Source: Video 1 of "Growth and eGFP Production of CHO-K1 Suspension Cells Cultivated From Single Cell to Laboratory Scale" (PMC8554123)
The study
The authors grow suspension-adapted CHO-K1 hamster cells in a microfluidic single-cell cultivation chip, in shake flasks and in a stirred tank bioreactor, and compare growth, cell size and eGFP production between these scales.

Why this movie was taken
It belongs to the growth comparison and shows cultivation in the chip. The opening card reads "CHO K1 constant cultivation". The images are phase contrast (40x objective), with no fluorescent marker; the cells appear to be the CHO-K1 line without eGFP, though the file's caption does not say so. One square PDMS-glass chamber, 8 µm high and about 200 µm wide (from its stated volume), fills the view. Chambers were seeded from an exponentially growing culture, usually with one to three cells. A 1:1 mix of fresh and conditioned medium flows constantly through the adjacent supply channels, at 37°C and 5% CO2. Images were taken every 20 min; the printed clock (hours:minutes) ends at 159:20. Scale bar 50 µm.

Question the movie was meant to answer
How do CHO-K1 cells grow and behave over several days in a constantly perfused chamber?

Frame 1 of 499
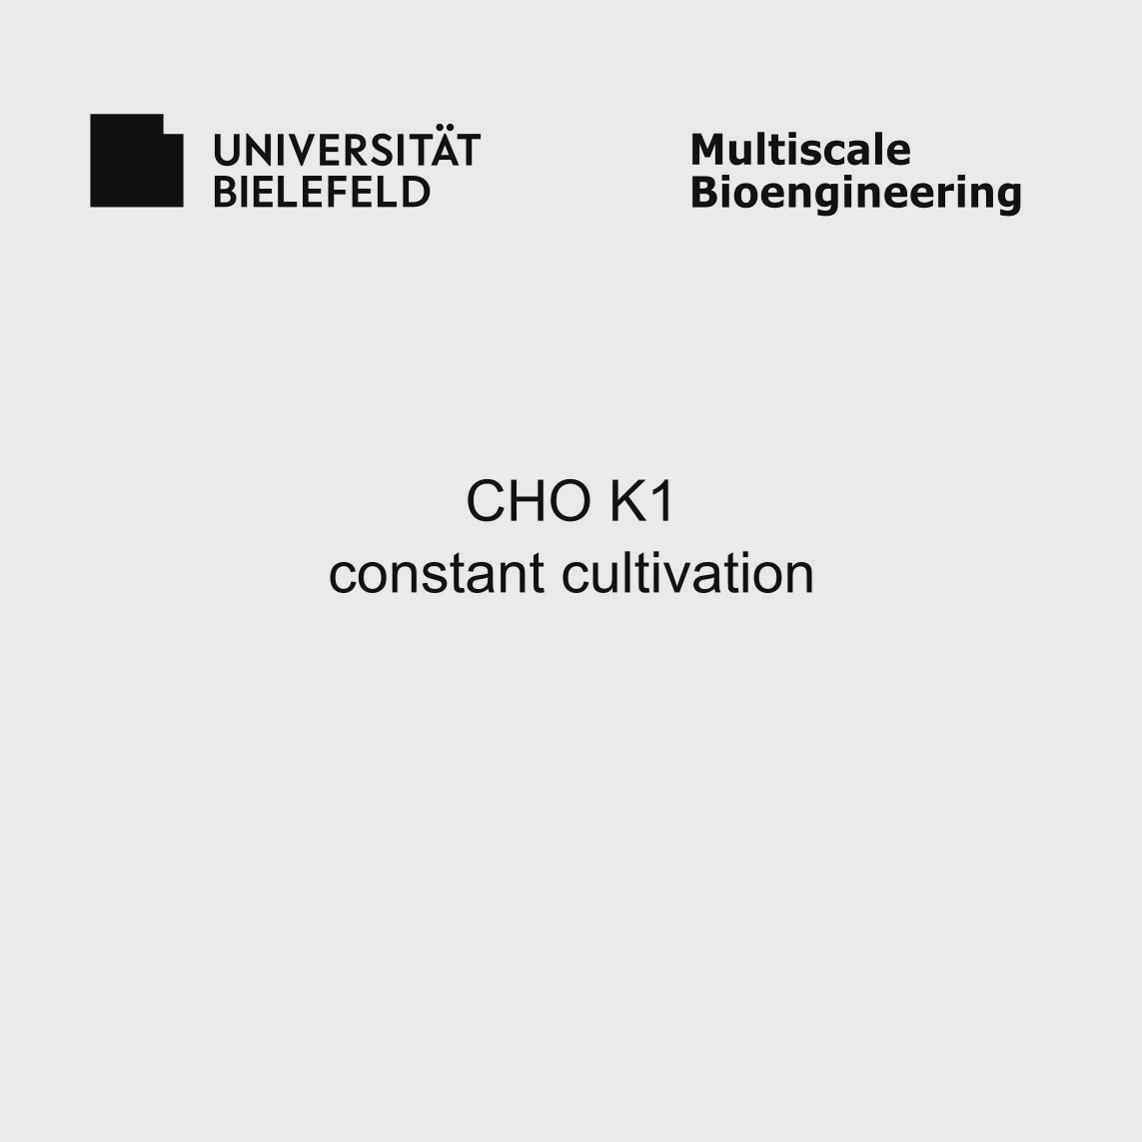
The system is a small founding population of CHO-K1 cells, a hamster ovary line that normally attaches and spreads but has here been adapted to grow in suspension. Such cells are typically about 12 to 15 µm across when free, so an 8 µm high chamber should flatten them markedly and keep their descendants in one layer, where each division can be followed. Medium flows through the neighbouring channels, and glucose, amino acids and oxygen probably reach the cells mainly by diffusion, while lactate and ammonium leave the same way. The conditioned half of the medium carries factors secreted by other CHO cells, which probably helps so few founders survive, since mammalian cells often stall at very low density.

In culture, CHO cells typically double in roughly a day: each cell gains mass, copies its DNA, rounds up for mitosis and pinches into two daughters. With nutrients held nearly constant, the experiment asks whether isolated cells sustain that cycle, how much individuals differ, and what happens as the chamber fills. Without a marker, phase contrast can show size, shape, division and lysis, but not molecular state.

This opening card names the constant cultivation but shows no cells, so the founders' number and condition cannot yet be judged.

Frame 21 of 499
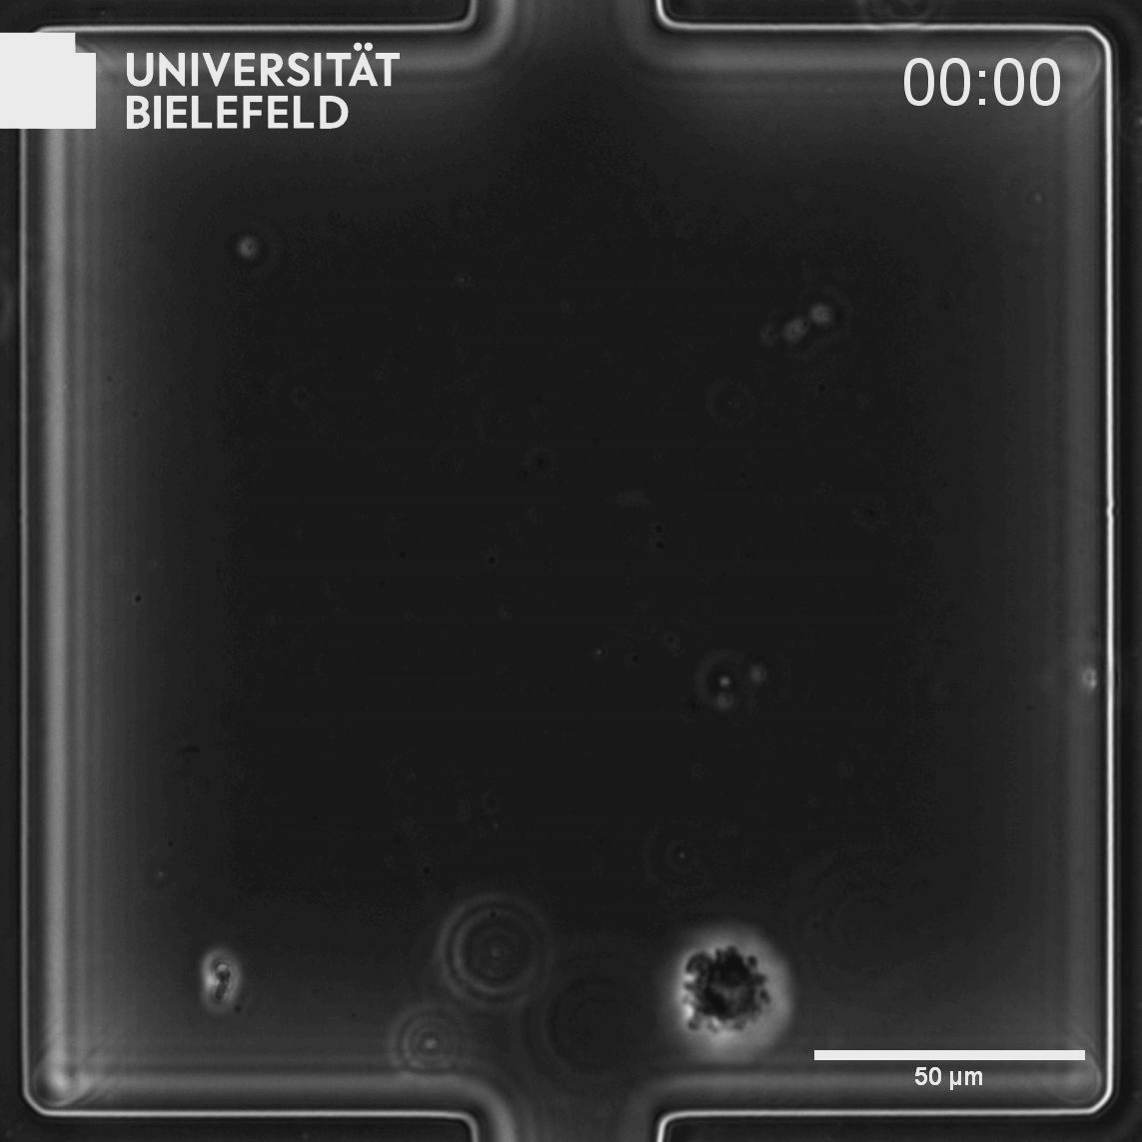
The chamber starts with a single convincing founder, so any colony that forms will probably be a clone of this CHO-K1 cell. It sits near one of the two openings that connect the chamber to the supply channels, where nutrient exchange should be good. Its body is about 13 µm across, or 15 µm including its surface knobs; if the 8 µm ceiling flattens it, that matches the volume of a sphere roughly 13 to 14 µm wide, a normal CHO size.

The founder has not spread on the glass, as expected of a suspension-adapted line, and short knobs cover its edge. These are probably blebs, where cortical actomyosin pressure pushes out membrane that has come loose from the cortex. In other cells, confinement or handling stress can cause this, but early apoptosis can too, and one image cannot separate them. The smaller, elongated body near the same wall, about 10 µm long, is more likely a dead cell or fragment than a second founder.

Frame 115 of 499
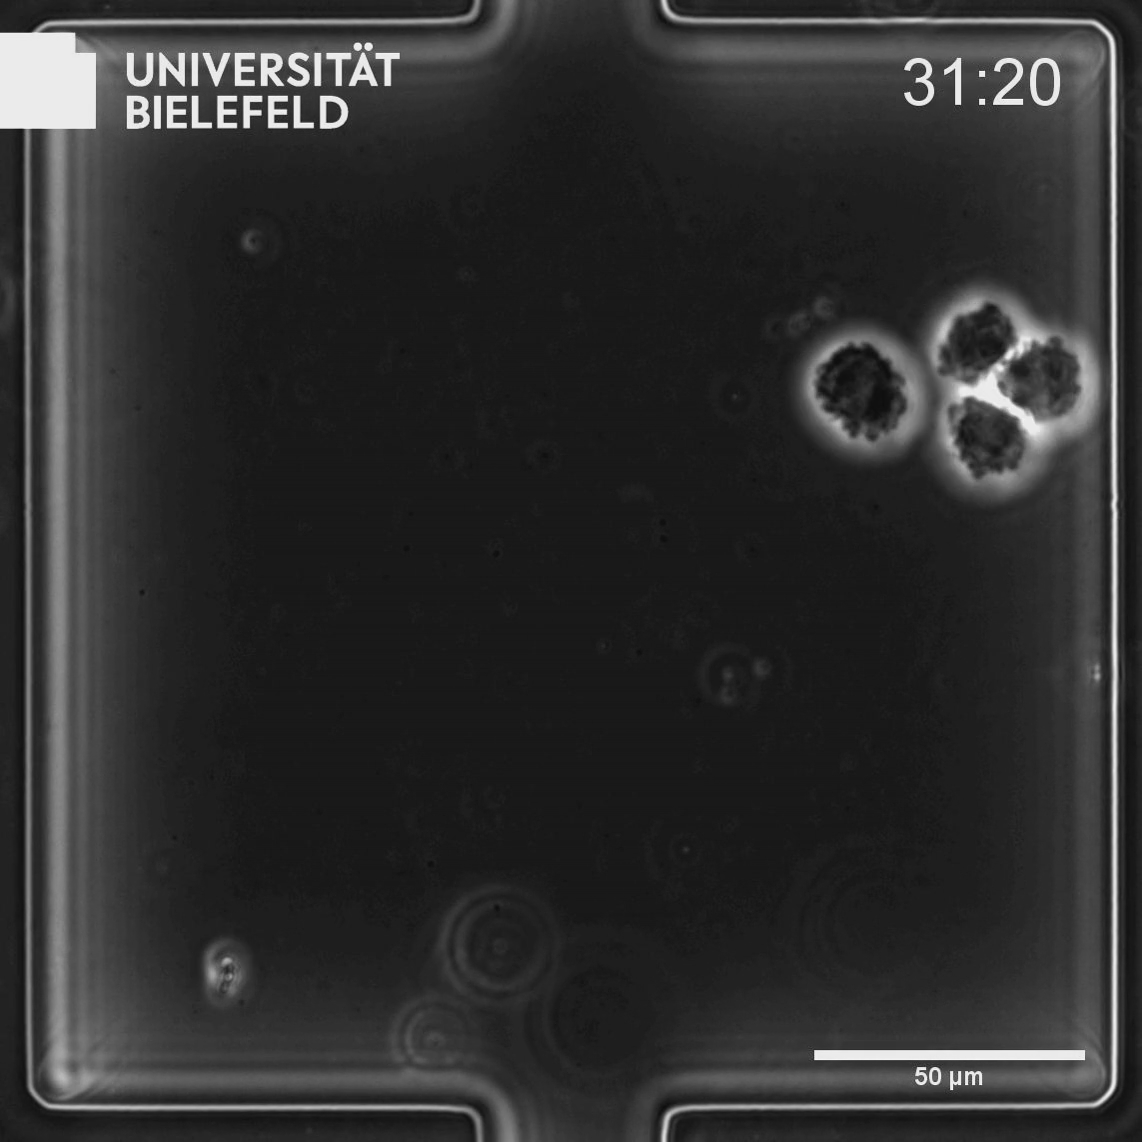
The founder has completed a normal cell cycle and its descendants are already four, so the persistent edge blebs reflect living cortical activity, not the apoptosis considered earlier. Its body grew from about 13 to 17 µm by 10:20, nearly doubling its area; under a fixed ceiling, area roughly tracks volume. By 11:40 it had lost most of its blebs and rounded to about 20 µm, as mitotic cells do when their cortex tightens, and by 12:20 it was two cells.

Both daughters repeated this sequence. One was smooth and round at 29:00 and two by 29:40; the other was smooth at 30:20 and two by 30:40. The second cycle therefore took 17 to 18 h, with the sisters dividing about an hour apart. The earlier of these divisions looked unequal, which probably explains why one of the four cells is larger than the rest.

The sisters moved nearly 70 µm apart, then regrouped before dividing, while the small wall body stayed put and unchanged, supporting its reading as debris. Their differing paths argue against uniform flow alone; confined bleb-driven migration is possible.

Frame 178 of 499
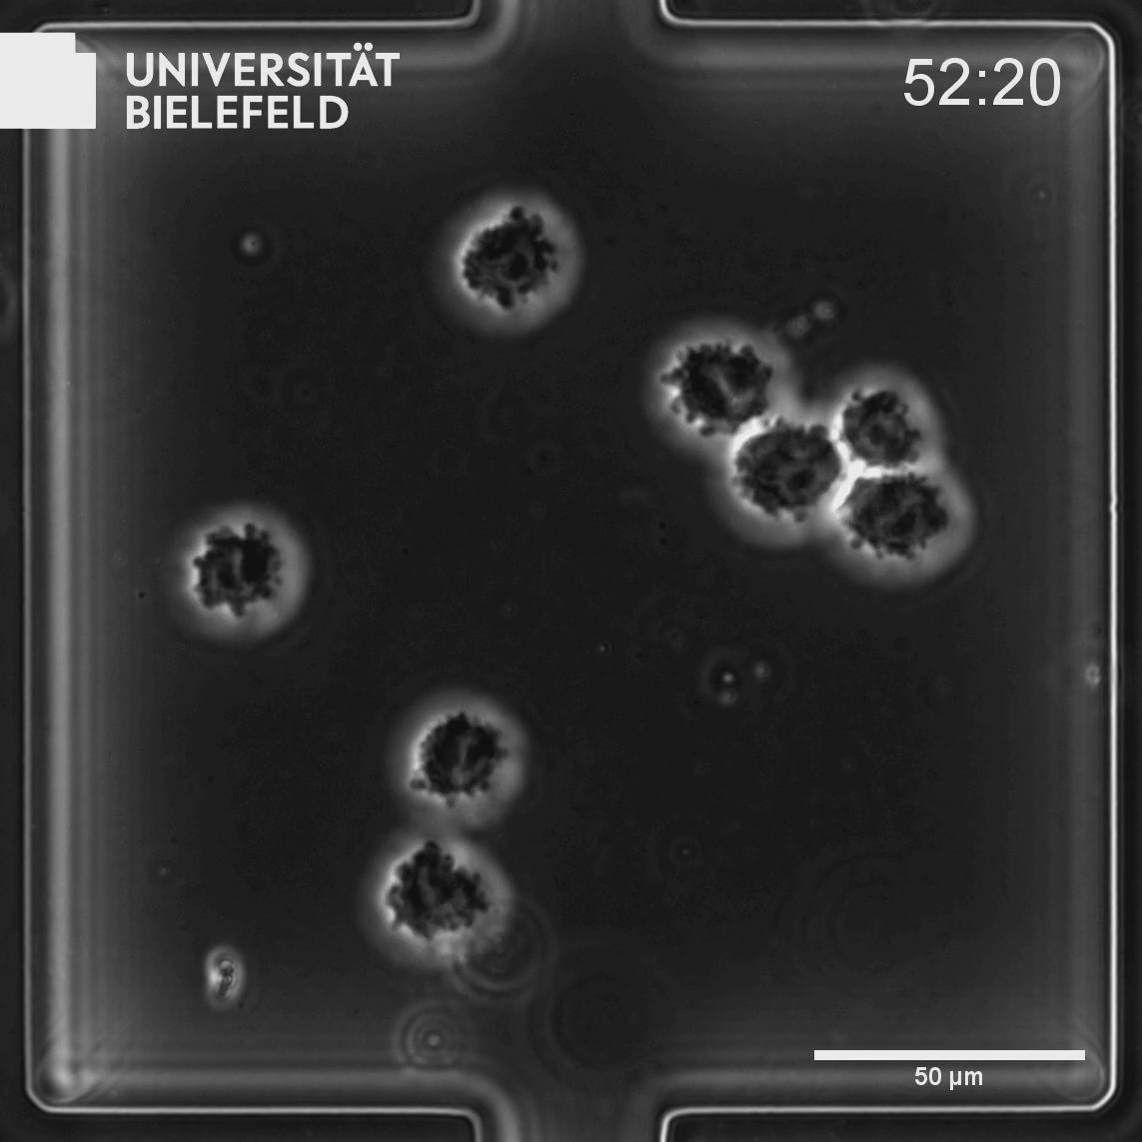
The clone has completed its third round of division, taking the colony from four cells to eight within about three hours. All four cells first grew, with no division seen through 42:00; they were then two cells each by 43:40, 45:00, 45:40 and 46:20. Each new cell thus appears viable, and the lineage remains loosely synchronous, as expected of close relatives, though the spread has grown from about one hour to three. These cycles lasted about 13 to 17 h, so this family is cycling faster than the rough one-day doubling I quoted.

At 45:20 one undivided cell is round and nearly bleb-free, with a uniformly granular interior, whereas its neighbours keep knobby edges and internal structure resembling a nucleus. It was in mitosis, because two small daughters had replaced it by 45:40. In other animal cells, a stiffened actomyosin cortex drives this rounding and the nuclear envelope breaks down. Rounding and division together took under an hour here.

Daughters stay paired for an hour or more, then disperse and partly regroup, so contacts are transient, suggesting weak adhesion. No cell loss is evident, and space does not yet limit growth.

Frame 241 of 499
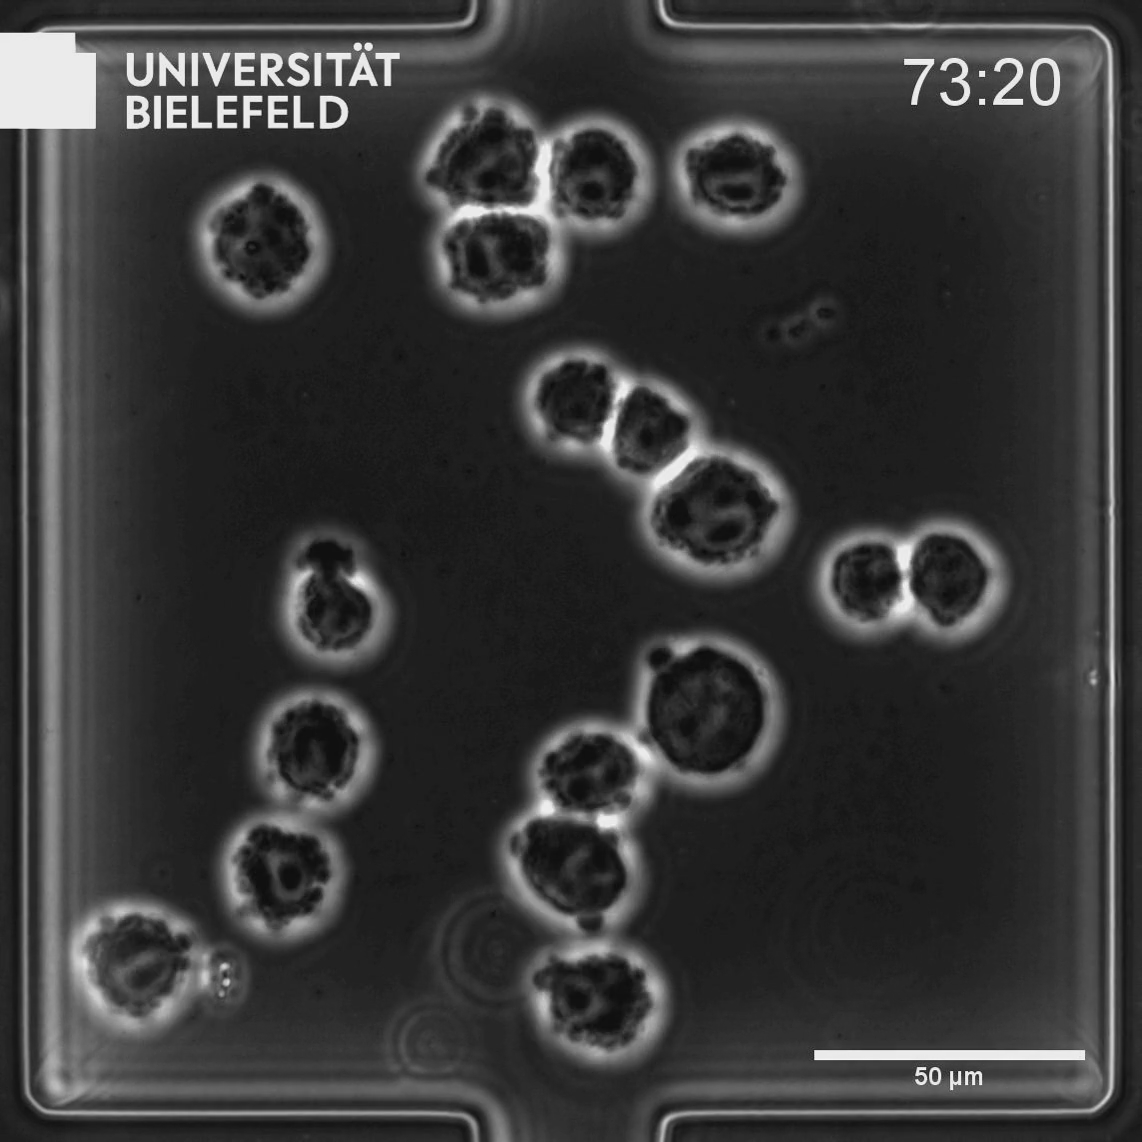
The clone has finished its fourth round of division and begun a fifth. All eight cells remained undivided at 56:00; the first had divided by 58:20, 15 cells were present by 62:20 and 16 by 65:00, so every cell divided. The middle of this round falls about 16 h after that of the third, a similar pace, with no sign that nutrients or waste are limiting growth. The divisions spread over nearly seven hours, against three in the previous round, so synchrony is already loosening.

The count then held at 16 through 71:00 and is now 18, after two smooth, round cells split by 72:20 and 72:40. Their daughters form two close pairs of small cells, roughly 13 to 16 µm across. Beside them, an unusually smooth, round cell about 21 µm wide is probably in mitosis.

One cell extends a large knob from one side, perhaps a big bleb, though damage is possible. The generally smoother edges may partly reflect a focus shift, since debris changed appearance too. Cells still regroup freely, with plenty of space.

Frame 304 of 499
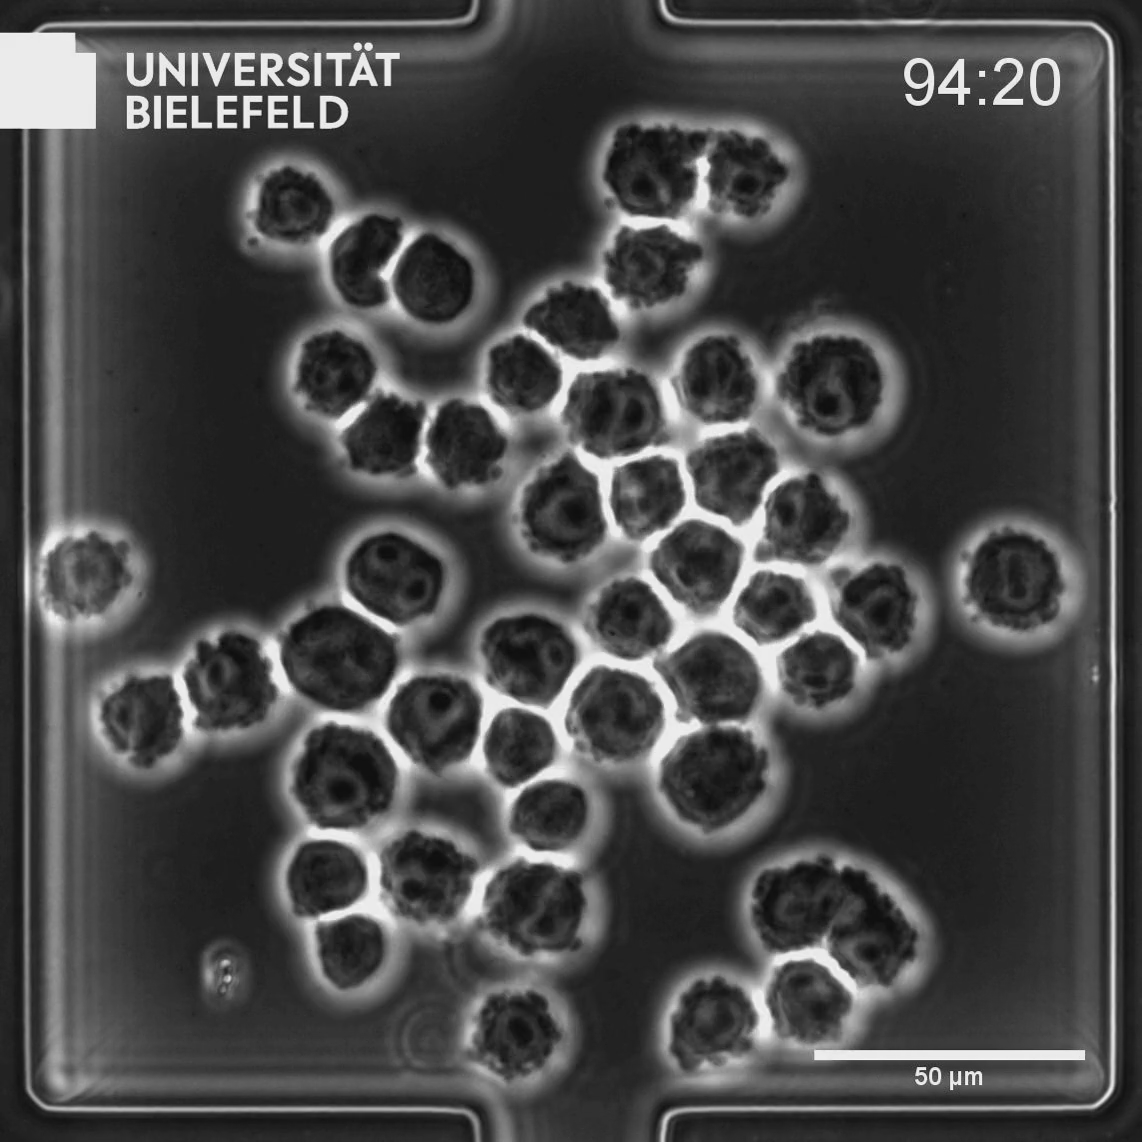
The clone has finished its fifth round of division and is well into the sixth, growing from 18 to about 46 cells in 21 h. That is a doubling in 15 to 16 h, so proliferation shows no sustained slowing. The count rose fastest between 76:40 and 80:20, to about 28, levelled near 32 by 87:20, then climbed again. The fifth round thus took over 10 h, as small differences in cycle length added up over generations.

Mitosis itself now varies. Most cells lose their blebs, round to about 20 µm and split within about an hour, but one near the side wall stayed smooth and round from about 80:40 to 84:00, before two small smooth cells took its place. Slow spindle assembly could cause such a delay. A giant about 24 µm wide, with several nucleus-like areas at 92:40, was rounded by 93:00, showed a dark bar like a chromosome plate at 93:20, pinched at 93:40 and was two cells by 94:00. It was probably polyploid, through failed cytokinesis or fusion, yet could still divide.

No clear lysis is visible. Loose chains at 90:40 have gathered into a one-layer cluster with flattened facing edges. Cells cover only about a quarter of the floor, so crowding did not force this; weak adhesion, motility or gentle flow could have.

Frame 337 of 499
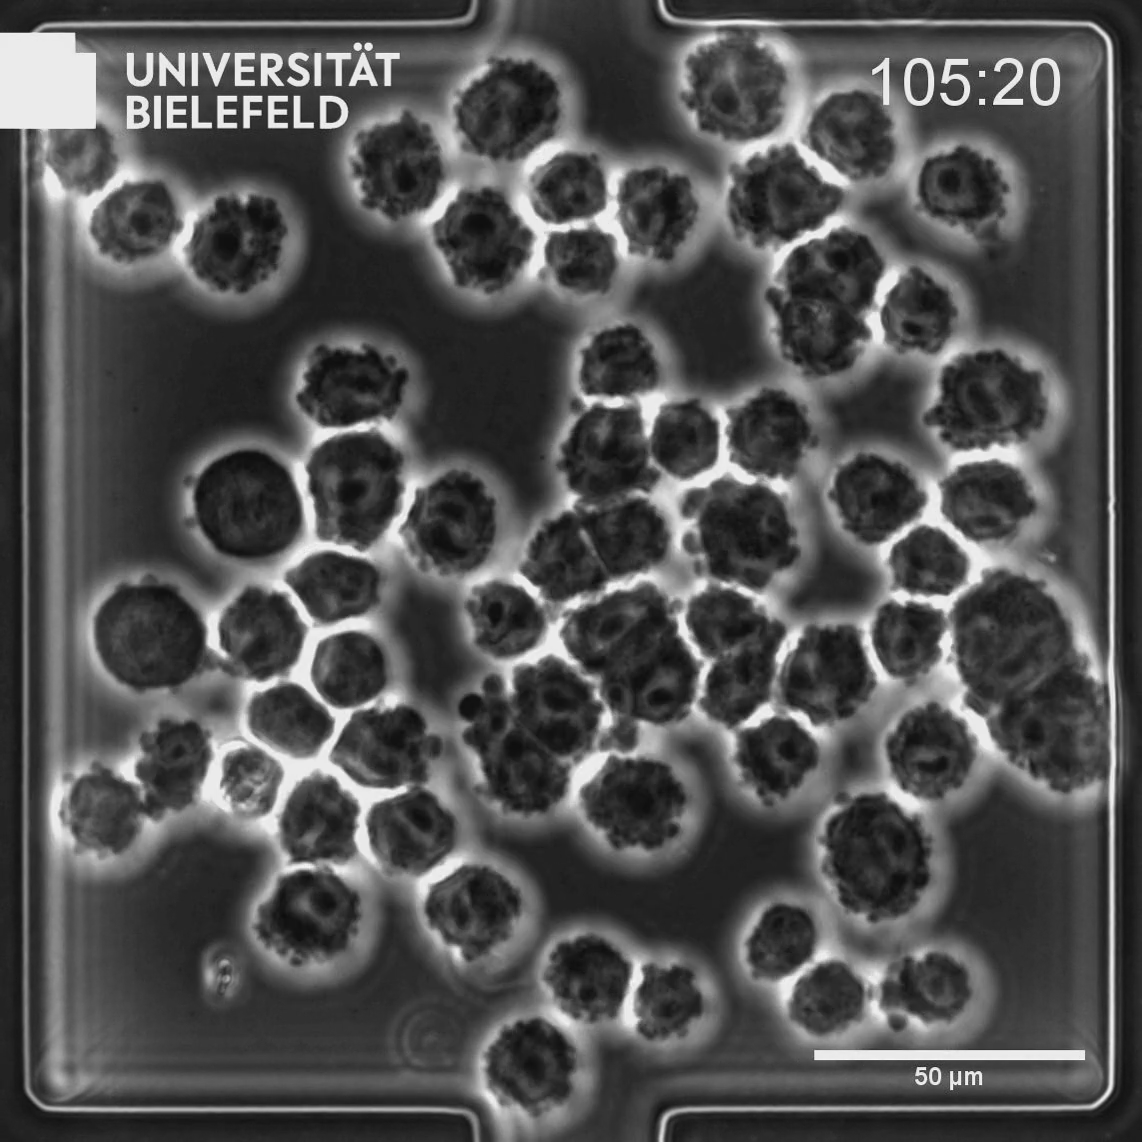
The clone has grown from about 46 to 65 cells in 11 h, so its sixth round is probably nearly complete, although mixed cycle stages now blur the rounds. This pace implies a doubling in roughly 22 h, but such a short window and uncertain cell boundaries cannot establish a lasting slowdown. Large, smooth, probably mitotic cells keep appearing, including two at 105:20, so division continues.

The first credible death appears among the cells beside the chamber wall. A refractile crescent at 102:20 is stretched between two neighbours until 103:20, then contracts by 104:00 into a shrunken, refractile body about 11 µm wide. Apoptosis is possible, but its molecular route is invisible here.

Several neighbours now press together without the bright gap usually seen between cells. A notably large pair persists as it moves to the side wall; at 103:40 a straight boundary runs through it, so tight adhesion between two oversized cells is likelier than fusion. Failed cytokinesis could still explain why each partner is so large. Elsewhere, clusters disperse and re-form, and roughly a third of the floor is occupied, so cells still have room to move.

